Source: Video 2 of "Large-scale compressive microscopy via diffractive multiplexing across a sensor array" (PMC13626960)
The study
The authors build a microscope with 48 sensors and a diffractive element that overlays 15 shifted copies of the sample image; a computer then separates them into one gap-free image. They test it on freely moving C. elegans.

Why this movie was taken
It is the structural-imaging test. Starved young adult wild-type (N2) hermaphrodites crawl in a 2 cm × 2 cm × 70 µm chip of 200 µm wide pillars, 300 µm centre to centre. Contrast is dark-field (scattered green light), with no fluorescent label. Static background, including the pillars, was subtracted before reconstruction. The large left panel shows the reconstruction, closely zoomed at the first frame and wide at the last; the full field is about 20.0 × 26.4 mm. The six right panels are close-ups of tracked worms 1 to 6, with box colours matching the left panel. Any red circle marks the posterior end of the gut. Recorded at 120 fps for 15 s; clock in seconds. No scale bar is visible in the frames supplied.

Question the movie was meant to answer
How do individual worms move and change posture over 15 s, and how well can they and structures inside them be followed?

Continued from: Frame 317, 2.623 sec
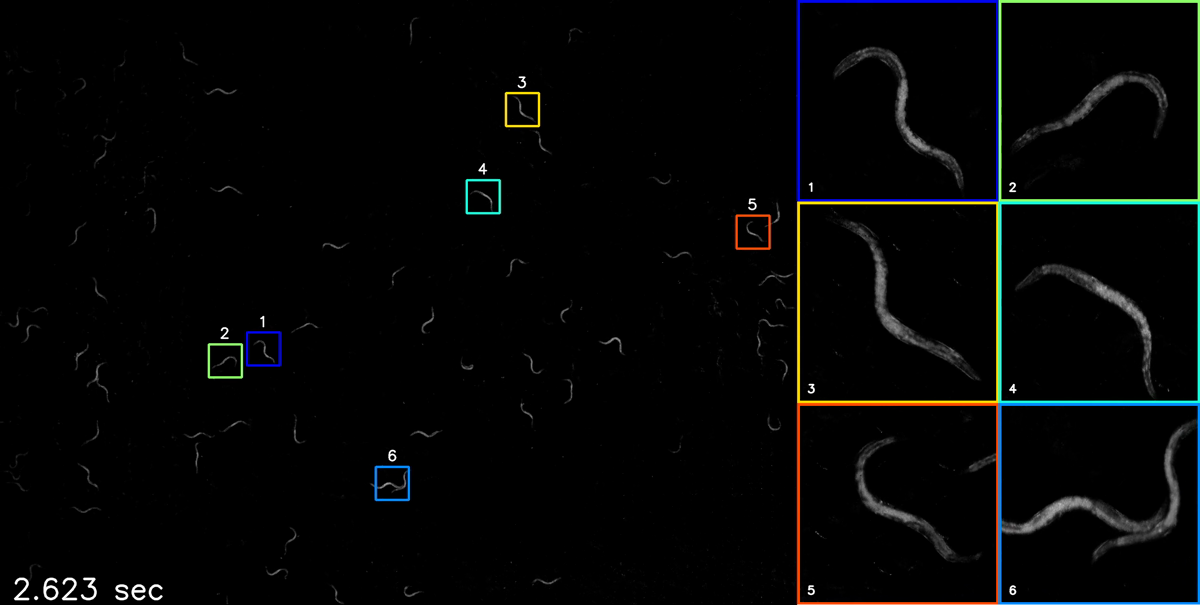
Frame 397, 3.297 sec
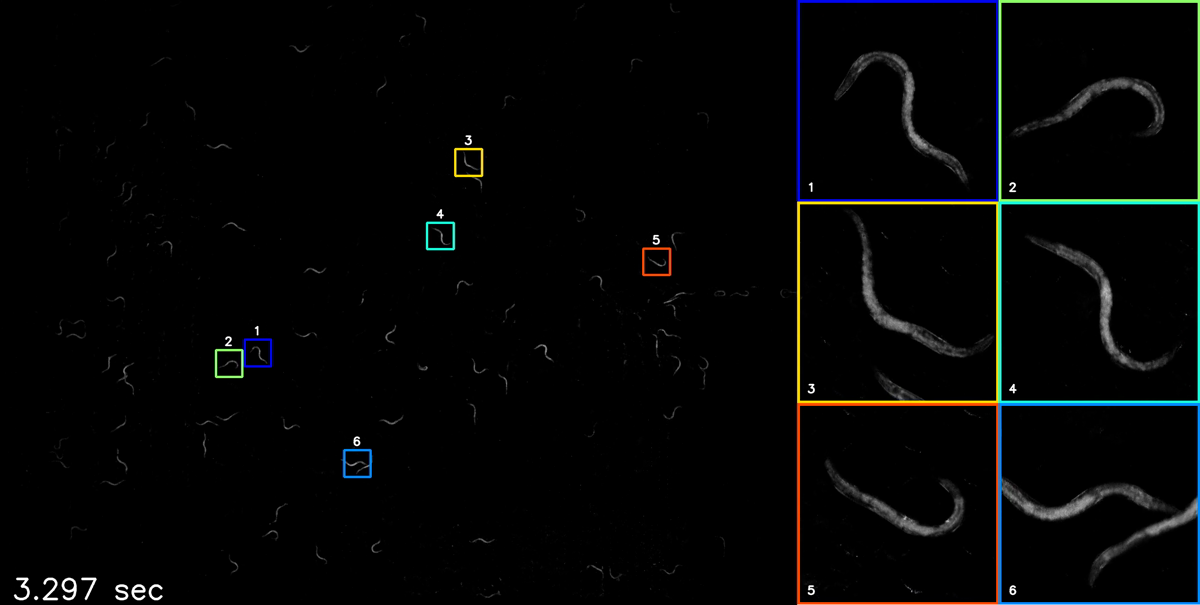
Worm 6 backs up after meeting its neighbour. From about 2.75 to 3.3 s its bends run toward the right end, against its own gut pattern, by roughly a quarter of a wave as that end draws back. Contact at a worm's front commonly triggers such retreats elsewhere (PMC2729924), but this movie cannot show that touch caused it. The neighbour meanwhile straightens.

Worms 3, 4 and 5 each start a new bend at the lower end while the upper end straightens, so their waves run upward along the body and the lower end leads. Worm 4's change of direction was brief: by about 2.75 s it is again sliding lower end first, and from about 2.9 s that tip turns outward into a full S. Worm 5's lower end is the one that was free of the hairpin; it curls steadily upward as the old bend runs off the upper end, which carries the former hook. The worm is thus continuing the same crawl that pulled it out of its fold.

Worm 2 curls its blunter, trailing end inward, mostly by about 2.9 s, and stops pulling away from worm 1. If that end is the head, this could begin the deep turn that often ends a reversal in other studies; a passive hook on a pillar remains possible. Worm 1's upper hook deepens slightly.

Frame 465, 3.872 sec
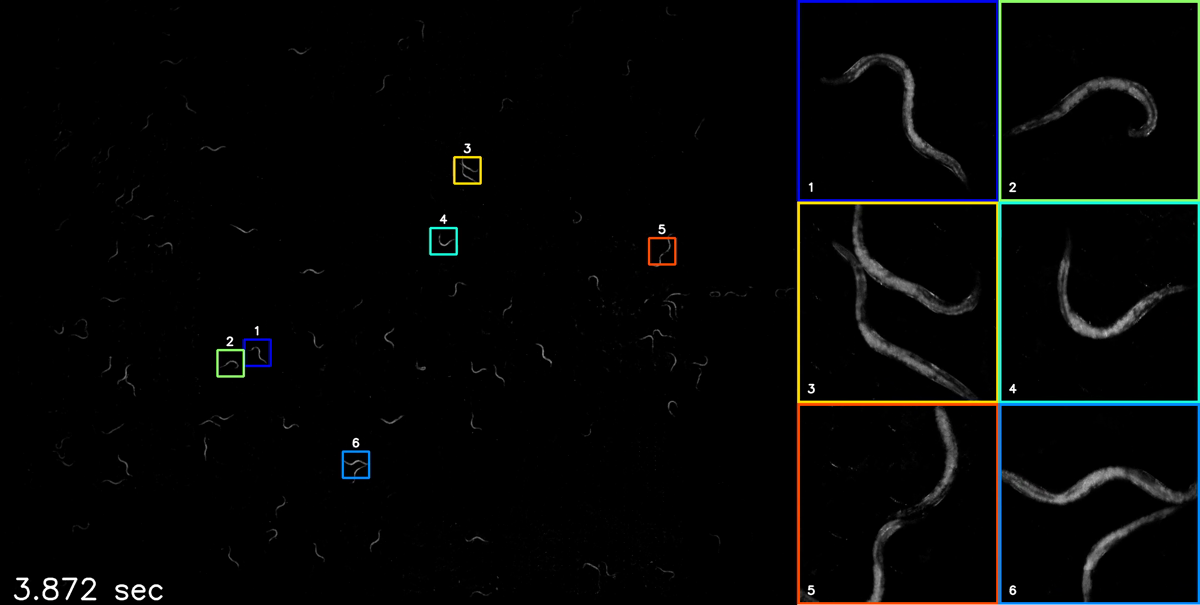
Worm 5 keeps crawling with the same end leading, the one that was free of the hairpin, so its escape is active crawling rather than passive relaxation. The curled leading tip opens by about 3.5 s and reaches toward a neighbour, and their tapered ends meet at about 3.7 s. The panel then re-centres on the touching pair, so worm 5's drop out of view is mostly a tracking effect.

Worm 6 ends its brief retreat: from about 3.5 s its bends again run leftward along the body and its right end leads, while the neighbour withdraws, tapered end last.

Worm 4 keeps feeding its body around a bend that stays near one place in the chip. The lower end advances and flares into a new bend while the old upper bend runs off the trailing end, as expected if muscle contraction passes backward. Worm 3 also advances lower end first, while another worm's thin end reaches its trailing half and turns outward on contact.

Worm 1 swings only its upper tip outward over a still trunk, so this could be head searching, though a tail flick remains possible. Worm 2's blunter end curls slightly tighter, still consistent with a deep turn or a pillar hook.

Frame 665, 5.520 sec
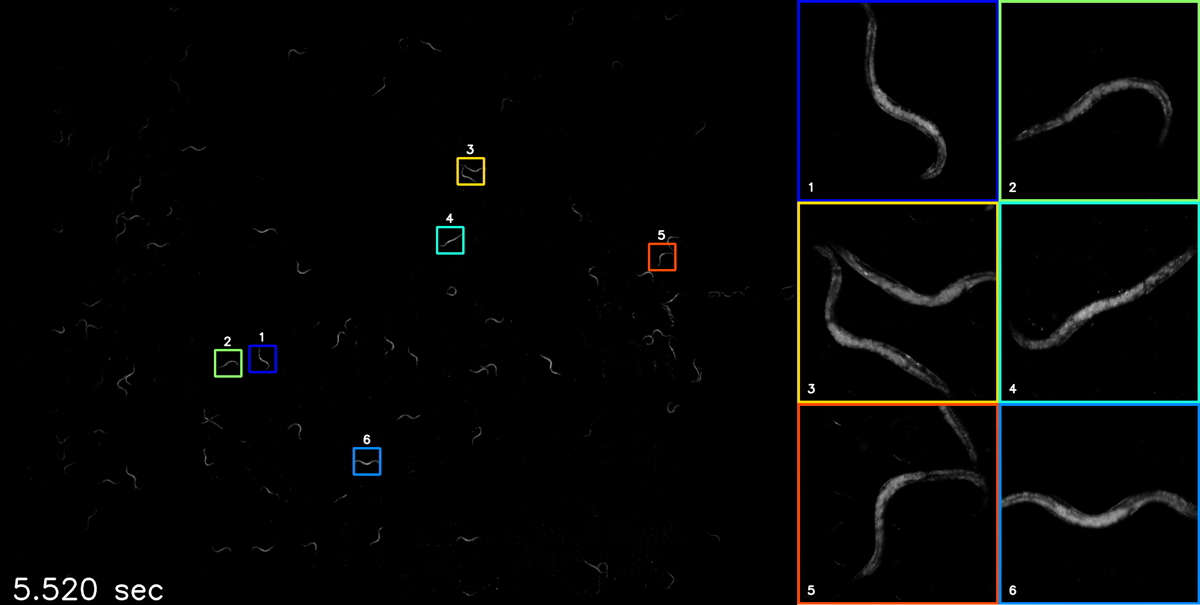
Worm 6 now shows crawling most cleanly: its crest stays almost fixed in the chip while the body advances right end first by roughly a third of its length. Muscle bends must therefore travel leftward along the body about as fast as it moves, with little slip. Its earlier backing was thus a short interruption of a rightward run.

Worm 1 only lowers its upper tip until about 5.0 s, then moves off lower end first, its old bend running off above while a new one curls the lower end. The tip movement preceded a switch back to its original direction.

Worm 2's curl opens at about 4.4–5.0 s with little travel. My deep-turn reading now looks unlikely; release from a pillar or head searching fits better.

Worm 4's left tip curls, then trails out straight as the worm leaves right end first. Worm 5's leading tip curls alongside its neighbour's tapered end, then opens by 5.25 s and turns away, so contact deflects it without a visible reversal. The neighbour touching worm 3 advances, then backs up after about 4.7 s.

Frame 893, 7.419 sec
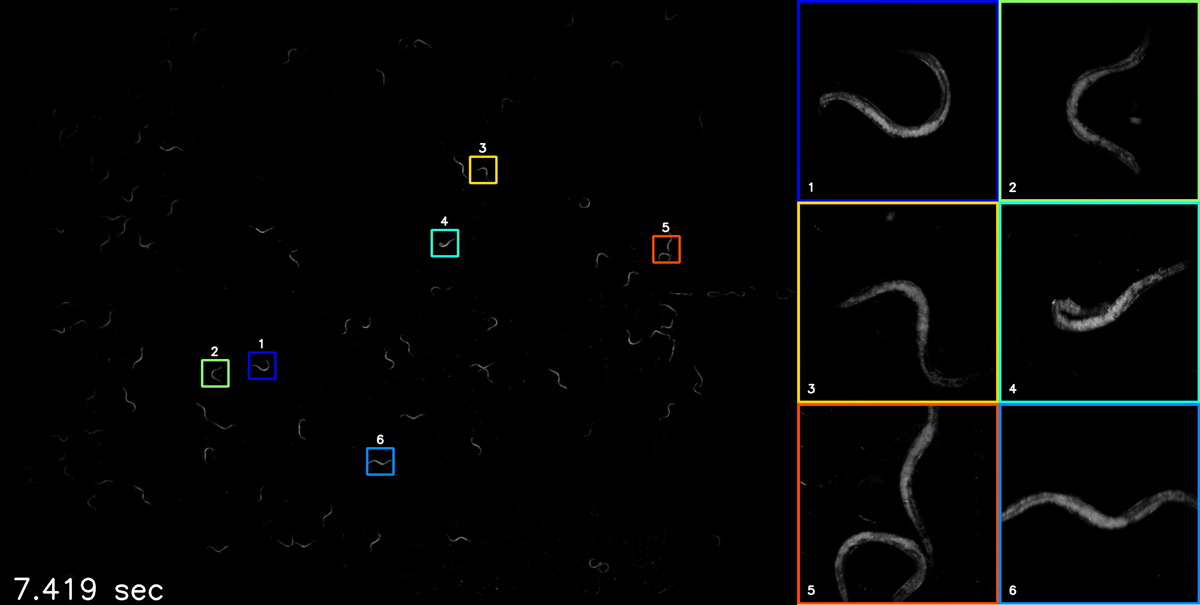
Worm 6 keeps crawling right end first, advancing about half a body length as roughly four-fifths of a wave passes leftward along it. This fits a cycle of about 2.4 s with little slip, and its smooth path suggests the pillars are giving body-wall muscle good purchase.

The other worms redirect themselves. Worm 1's lower, leading end curls deeply until about 7.1 s, then opens to the left, so the deep bend steers it onto a new heading. Worm 2 straightens, resumes crawling tapered end first and bends that end round beneath its trunk. Such repeated travel weakens my guess that the tapered end is the tail.

Worm 4 stops leaving right end first: its left end folds into a tight hairpin while its right end draws in, probably a deep turn. Worm 5 coils by about 6.5 s, then holds a loop wide enough for a hidden pillar; its neighbour's tapered end then extends onto it. The worm kept in panel 3 advances right end first, flaring a new bend.

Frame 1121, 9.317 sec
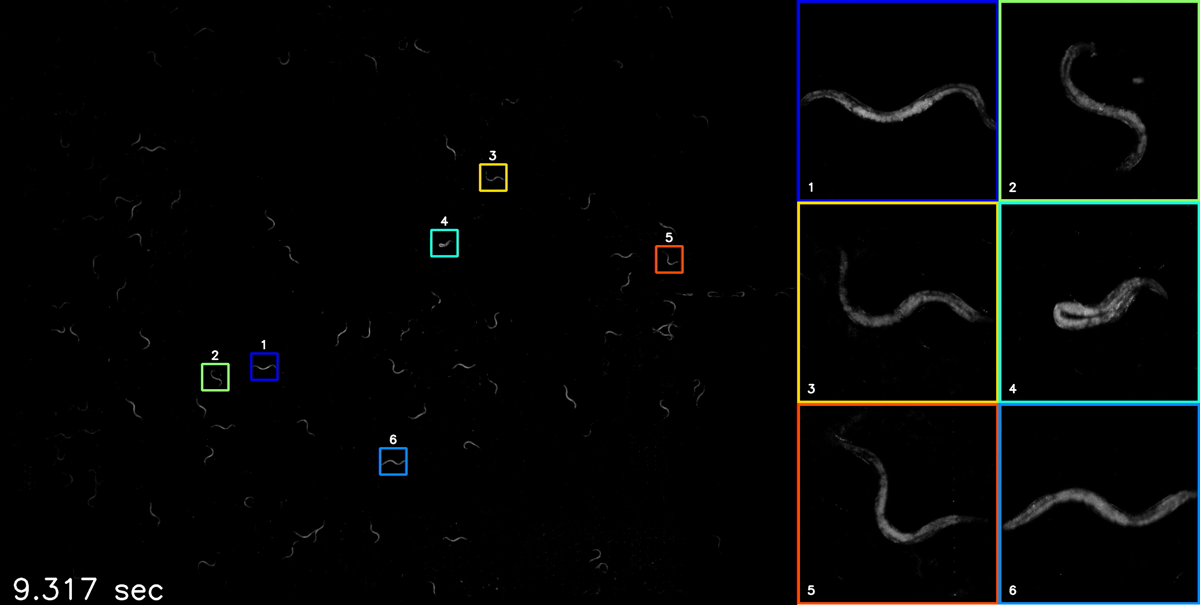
Worm 4 is carrying out a deep turn, with its bend travelling along the body rather than merely being held. The hairpin's crest stays nearly fixed in the chip while the short arm lengthens steadily beside the other, so the fold now lies near mid-body. Body-wall muscle is probably shortening along one side, sending one end back alongside the trunk. By 9.3 s a tip hooks out beyond the paired arms; completing this would nearly reverse its heading, like the omega turns of searching worms elsewhere.

Worm 1 slides leftward until about 8.1 s, then crawls right end first as its bends shift left, so its new leftward heading was brief. Worm 2 advances about a quarter of a body length, lower end first. Worm 3 advances rightward, then nearly stalls from 8.7 s.

Worm 5's loop opens by 7.7 s and unwinds as the right end leads, while its neighbour withdraws. Worm 6 keeps crawling right end first, its cycle now about 2.2 s.

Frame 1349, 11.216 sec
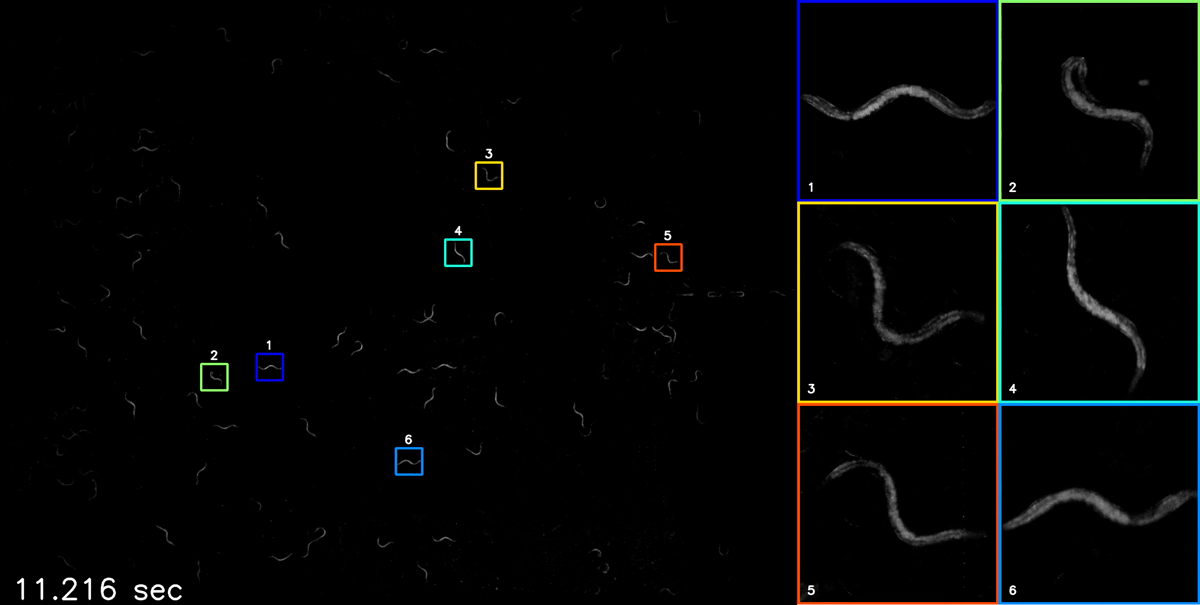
Worm 4 completes its deep turn: the fold runs toward one end while the other leads away. Until about 9.97 s, the trailing arm shortens around the hairpin; by 10.27 s it has swung open. The worm then crawls right, then downward, with bends passing to its trailing end at about one full wave per second. Body-wall contraction probably carries the fold along, though stored elastic strain may speed its opening. Elsewhere, a head-first deep bend starts an omega turn after a long reversal, travels backward, and ends in a forward run (PMC3614513). Worm 4 repeats that order, so the end that folded first and now leads is probably its head.

Worms 3 and 5 stall, then from about 10.3–10.6 s their upper ends extend and hook left as their right ends draw in. Both have switched direction, but without known heads neither can be called a true reversal.

Worm 6 returns to nearly the same posture after 1.9 s, having advanced just over half a body length. Worm 1 advances rightward with little slip, then nearly stops by about 10.6 s. Worm 2's blunter upper end doubles back along its own trunk: the folded arm grows to about a quarter of its length by 11.2 s as the lower end turns outward.

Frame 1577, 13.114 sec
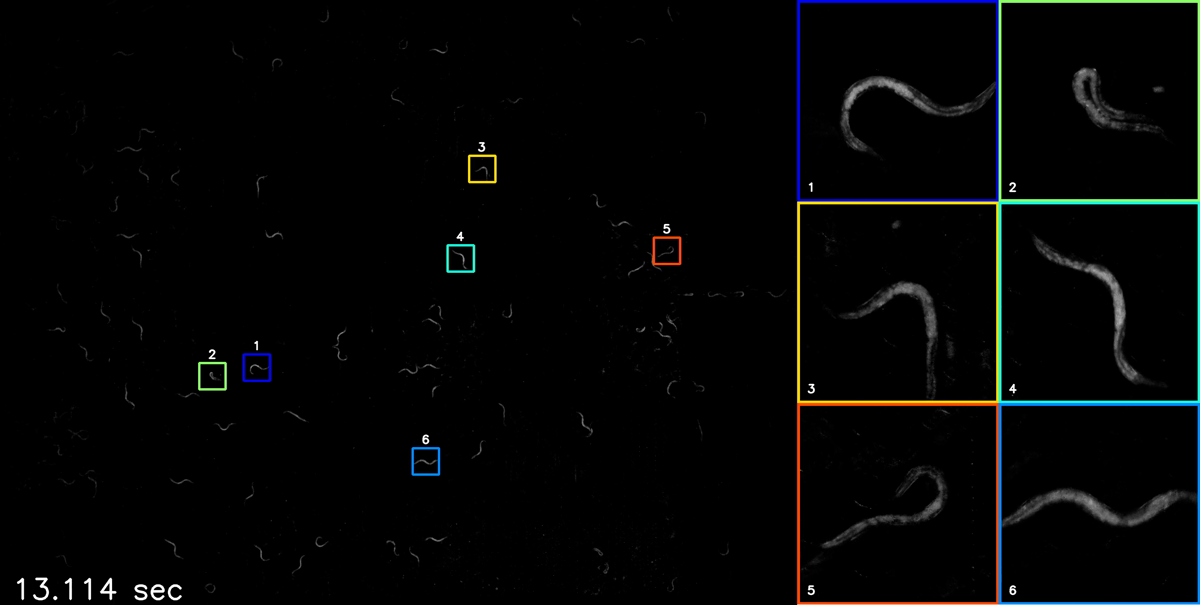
Several worms change gear, switching the direction in which bends travel. Worm 4 crawls lower end first until about 12.2 s, pauses, then retraces its track; its 13.1 s posture nearly repeats that at 11.9 s. Probably muscle drive passed from one locomotor circuit to the other, and if its leading end was the head this is a reversal. Worm 1 ends its pause at about 11.9 s and sets off left end first, that tip curling into a deep bend. Worm 5 advances left until its tip meets or nearly meets a neighbour at about 12.5 s, then backs away slightly as its right end curls. Touch can trigger such retreats elsewhere, but coincidence is possible.

Worm 2's fold stays nearly fixed in the chip but travels along its body: the blunter end slides back beside the trunk as the lower end draws in, moving the fold from about a quarter to two-fifths of body length behind the blunter end. This is how worm 4's turn proceeded, and it follows a run led by the tapered end, so worm 2 is probably making a deep turn led by its head, the blunter end.

Worm 3 continues upper end first, then slows after its trailing hook opens between 12.2 and 12.5 s. Worm 6 completes another cycle in about 1.8 s, again advancing about 0.6 body length.

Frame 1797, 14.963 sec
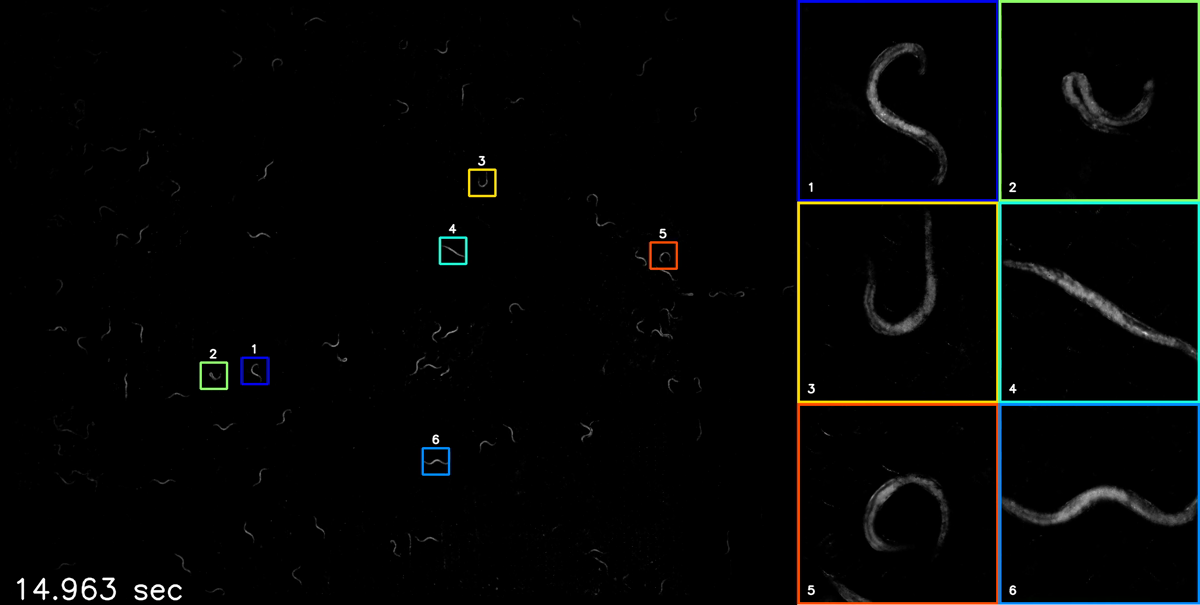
Worms 1, 2, 3 and 5 use deep body bends to reorient, suggesting that one-sided muscle contraction steers as well as propels them. Worm 5's hooked end leads around a hairpin and extends left by 14.64 s, as its other end draws in. This travelling fold fits an omega-like turn. By 14.96 s its leading end appears to have curled into a ring wide enough for a hidden pillar. Worm 2's turn also progresses: its blunter end slides out past the trunk and swings upward while the opposite arm shortens, so the fold moves from about two-fifths to just past half of body length. The crest hardly shifts in the chip, as expected when the body feeds through a bend too tight for a pillar; the turn is slow and unfinished.

Worm 1's former left end sweeps round its C and extends downward, fastest before about 13.7 s. Worm 3 switches direction: its lower end curls and leads into a U.

Worm 4 keeps backtracking upper end first. Its bend runs off the trailing end, whose hook opens after 14.64 s, leaving the body nearly straight.

Worm 6 nearly pauses from 13.7 to 14.3 s, completing only about two-thirds of a cycle, so its steady rhythm was a sustained bout rather than a fixed pace.

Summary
*C. elegans* crawls when body-wall muscle passes alternating bends along a pressurised body, and resistance from the surroundings, here hidden pillars, turns those bends into thrust. Worm 6 showed this best. After slowing on contact with a neighbour and backing up at about 2.75–3.3 s, it crawled right end first for nearly ten seconds. Its cycle shortened from about 2.4 s at 5–7 s to about 1.8 s at 11–13 s, each cycle carrying it a little over half a body length, and it nearly paused at 13.7–14.3 s.

The others mixed bursts, pauses, direction switches and deep bends. Worm 1 burst lower end first at about 0.13–0.5 s, paused, backtracked by 1.5 s, and changed direction several more times. The hairpin worm in panel 5 crawled out of its fold free end first, its trailing hook springing open near 2.4 s, and kept that end leading until it met a neighbour. Worm 4 made an omega-like turn from about 7.4 to 10.3 s, its fold travelling along the body, then backtracked after 12.2 s. Worm 2 began a similar, slower turn at about 10 s that was unfinished at the end. By 14.96 s, worm 5 had rounded another hairpin and formed a ring. This variety fits food searching, but without fed controls it cannot be attributed to starvation.

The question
The movie answers clearly for movement and posture, but only partly for internal structures. All six panels let body shape be followed to 14.963 s. Worms crawled along their own tracks, switched direction and folded deeply; worm 6 at 5–13 s and worm 4 at 7.4–10.3 s show this best. Contacts in panel 5 and tight folds, such as worm 2's at 14.963 s, make outlines and identities harder to follow.

The bright core, probably gut, remains recognisable in most worms. In worm 6, the edge of the bright mid-body and bands beside it kept their places through almost the whole movie, well enough to separate body movement from bend movement. Individual granules were followed only over early intervals, around 0–0.125 s. No red circle marks the posterior gut, so its tracking cannot be judged. Heads are not marked, but in worms 2, 4 and 5 a run led by one end was followed by a fold led by the other. That is the order of a reversal and omega turn in other work (PMC3614513), so the end leading each fold is probably the head.

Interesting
Worms sharing one chip crawled at different rhythms: worm 6 took about 1.8–2.4 s per wave, whereas worm 4 passed about one wave per second after its turn. This could reflect behavioural state or local pillar contact. I am fairly sure of the difference, but not its cause. Tracking more worms with pillar positions restored, fed and starved, would test both.

The hairpin worm's curl shrank slowly, then opened within about 25 ms near 2.4 s. Released elastic strain could explain this, as could an active flick. The speed is fairly certain, the mechanism is not. Imaging muscle calcium, or repeating it in pillar-free chambers, could separate them.

Worm 6 slowed, backed up by roughly a quarter of a wave and resumed, all while a neighbour lay against its leading end. Worm 5 also backed away after its tip reached a neighbour at about 12.3–12.5 s, yet only turned aside at its first contact at 3.7–5.3 s. Touch may trigger some of these retreats, but three contacts cannot show it; confidence is low. Counting reversals with and without contact, and repeating it in touch-defective mutants, would test this.

